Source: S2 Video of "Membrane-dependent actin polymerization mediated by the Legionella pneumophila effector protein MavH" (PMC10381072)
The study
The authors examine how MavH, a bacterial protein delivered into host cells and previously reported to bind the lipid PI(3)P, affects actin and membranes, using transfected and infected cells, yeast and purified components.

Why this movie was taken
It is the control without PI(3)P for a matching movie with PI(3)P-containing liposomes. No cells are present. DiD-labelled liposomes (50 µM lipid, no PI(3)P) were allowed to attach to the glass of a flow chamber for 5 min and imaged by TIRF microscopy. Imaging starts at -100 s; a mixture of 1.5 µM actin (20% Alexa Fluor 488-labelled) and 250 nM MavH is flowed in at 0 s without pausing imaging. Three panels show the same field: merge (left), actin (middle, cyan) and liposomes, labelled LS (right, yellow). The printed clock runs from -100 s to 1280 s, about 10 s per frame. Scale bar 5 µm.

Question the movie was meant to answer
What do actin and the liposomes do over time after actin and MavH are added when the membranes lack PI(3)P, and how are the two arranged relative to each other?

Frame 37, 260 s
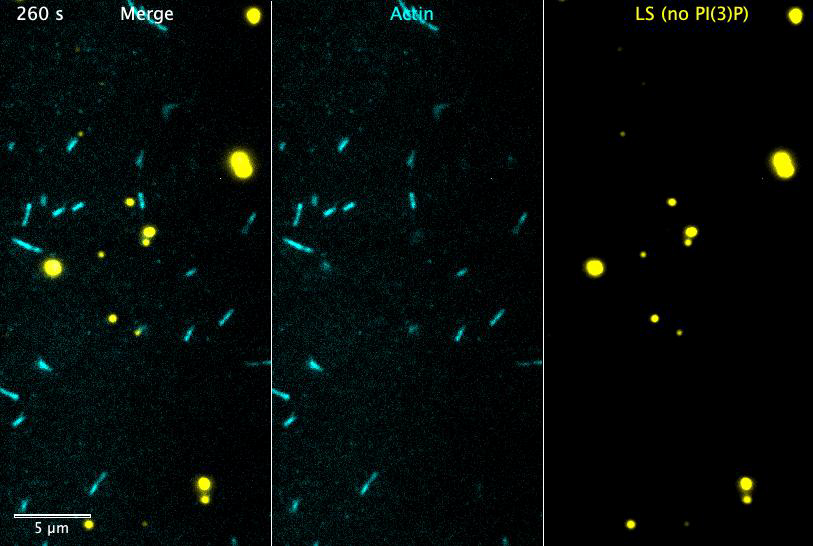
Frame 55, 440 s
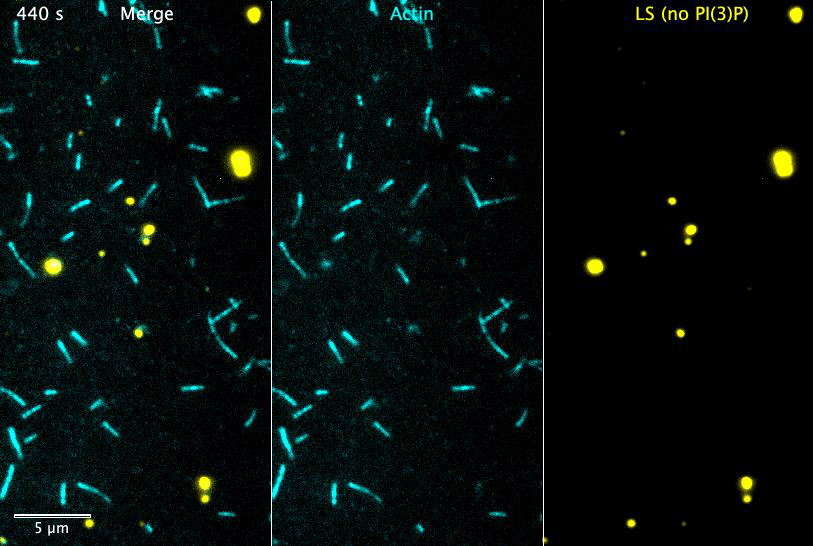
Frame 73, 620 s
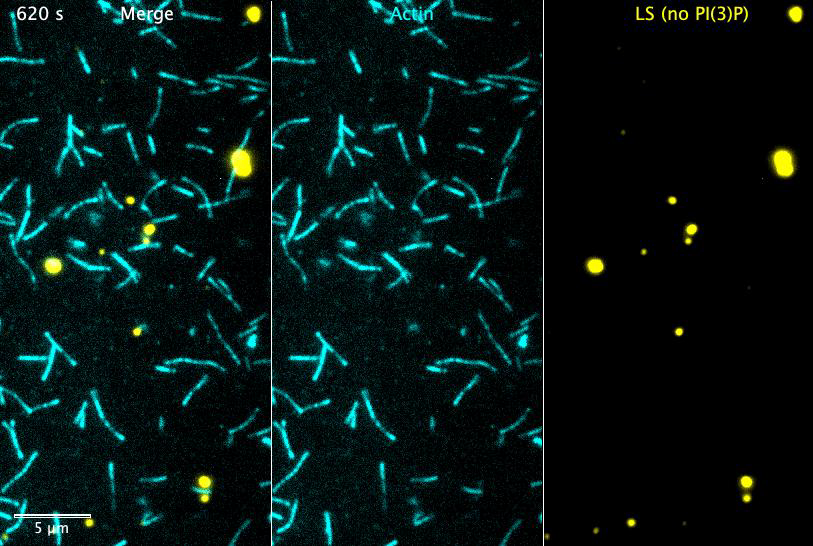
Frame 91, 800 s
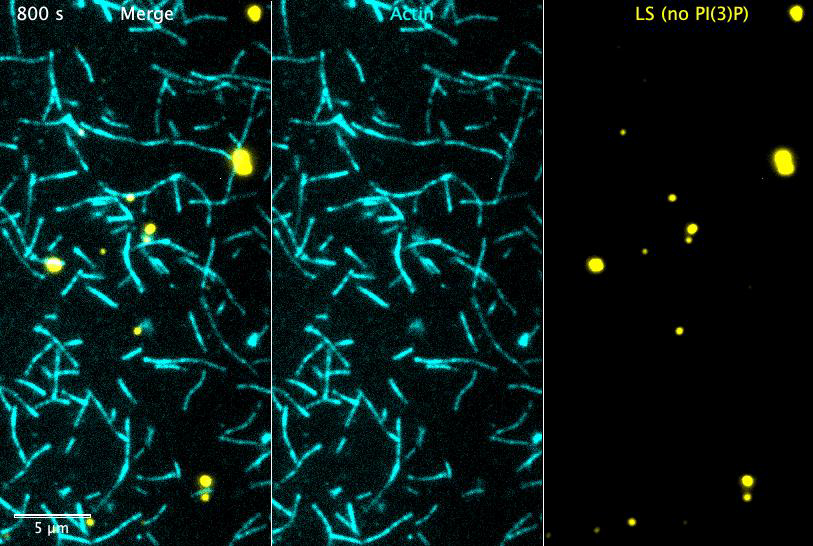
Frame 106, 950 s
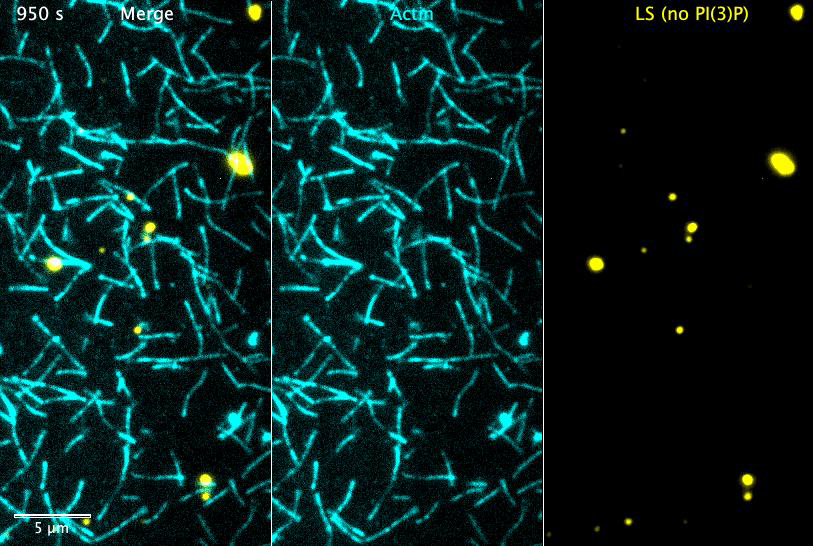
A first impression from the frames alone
Filaments meet at their ends, making pivoting V and fan vertices away from lipid. Seen: a V forms by 440 s, and by 530 s additional arms converge at about the same vertex. It has opened into a crossing by 570-600 s. Other L or V pairs share an end at 370-570 s. Inference: randomly landed rods should mostly give isolated rods, X crossings and T contacts, so repeated tip-to-tip vertices could mean something sticky sits at filament ends, for example end-bound MavH that self-associates. This is more specific than the general cross-linking in the notes. Chance, and two ends tethered to the same glass defect, are not excluded.

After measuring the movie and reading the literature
One actin V is real, but not tip-joined
In the one V-shaped actin meeting followed in detail, both filament ends grew past the meeting point, so it looks like two surface-held filaments catching on each other and not like glue held at their tips; what causes the catch is untested.

Three tests that would decide this cannot be run: labelled MavH, marked barbed ends, and an actin-alone movie. What follows rests on one V followed in detail, out of 32 contacts lasting three frames or more.

When actin and MavH are flowed over liposomes lacking PI(3)P, short filaments settle on the glass and some meet as V or L shapes. The named V is real. One filament is present from about frame 40; a second, already full length, arrives at frame 53 and a clean V stands from frame 54. It is not a branch. The 'additional arms' are mostly passing rods.

Its movement argues against tip-bound glue. The first filament swung about a point 1.6 µm from the later vertex and kept that pivot afterwards. Meeting cut the swing of its end threefold, so the filaments do hinder each other. But both of the two joined ends then grew about 1 µm beyond the vertex, at 3.0 and 4.3 nm/s, leaving the crossing behind. A bond at the tips would have travelled with them. Growth suggests both ends are barbed; polarity was not marked.

Some measurements are less friendly. The crossing ranged over 0.6 µm along the second filament, but two of nine frames make that range; in the other seven it was nearly still. The second filament is steadiest towards the vertex, so it could be stuck to the glass there.

Are end-to-end meetings commoner than chance? After shuffling and redrawing the real filaments, eight of nine frames were ordinary, yet the sum was 57 end-end contacts against 40±7.5, with an unremarkable share of all contacts. Five other frames gave 46 against 25±6 and a raised share, but one crowded frame supplied 25. At a tighter tolerance the share was again ordinary. The detector often mistakes crossings for T contacts. An excess is possible, not established.

The matching PI(3)P movie cannot test this, because most vertices viewed sit on lipid spots. Fig 4C shows comparable contacts with actin alone. The buffer contains 0.6% methylcellulose, which at higher concentration gathers actin into asters by itself (PMC9481034). The passages I read do not discuss these contacts.

I conclude that this V is real and that the end-bound MavH reading is not supported by it. Filaments catching near their ends and outgrowing each other is the likeliest account. The cause of the catch, including a weak, slipping MavH link, is untested.

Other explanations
1. Tip-bound MavH self-associating and holding ends together (about 5%). For: both joined ends are growing ends; the paper infers leaky barbed-end capping. Against: both ends grow about 1 µm past a contact that stays behind. Brief tip contact later left behind is not excluded.
2. Weak side-to-side link near the ends, by MavH or by crowding (about 15% as main cause, and possible within the best explanation). For: damped swing, sites lasting several frames, stationary crossing in 7 of 9 frames. Against: excursions in frames 58 and 61.
3. Shared sticking point on the glass at the vertex (about 10%). For: vertex nearly fixed in place; arm 2 steadiest towards it. Against: arm 1 pivots elsewhere and swept through the site without stopping before contact.
4. Chance overlap alone (about 5%). For: 8 of 9 frames ordinary in one test. Against: damped swing; excess in frames 69-70 and in the second set.
5. Branching from the vertex: rejected for this V, since arm 2 arrives preformed.
6. Display artefact: no repeated frames after actin entry; saturated actin pixels at or below 0.4% to frame 79.

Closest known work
PMC10381072 (opened): source paper; slow, paused growth with MavH; contacts not discussed.
PMC9481034 (opened at passages), nearest in mechanism: methylcellulose alone gathers actin into asters by depletion forces. Same: contacts without a specific linker. Differs: much more actin and methylcellulose, bundles, about an hour or more. Left as new: only a description of single filaments meeting near growing ends and outgrowing the contact with MavH present.
PMC9674292 (opened at passages): VopF/L TIRF in the same 0.6% methylcellulose buffer; filaments held by a surface-bound processive factor grow at the anchor while the body moves. Differs: here the body is still and the end grows out past the contact.
PMC2443286, PMC10692737, PMC4660045: search abstracts only, not opened.
No paper found on MavH joining ends.

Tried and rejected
First classifier never returned end-end because of a boolean bug. The second split crossings into V contacts and its null was under-dense; it showed end-end 20 and 28 in frames 69 and 72 against 7-10 shuffled, and was replaced by a merged version tested on planted pairs. The replacement null still has about 10% fewer rods than real, which may create part of the excess, while re-rendering can inflate end-end counts. The two frame sets disagree in strength; frames are not independent and clusters count several pairs. Pivot values after frame 66 are contaminated. Lipid at the vertex read zero but the channel is clipped. The first sliding measurement crashed and was redone.

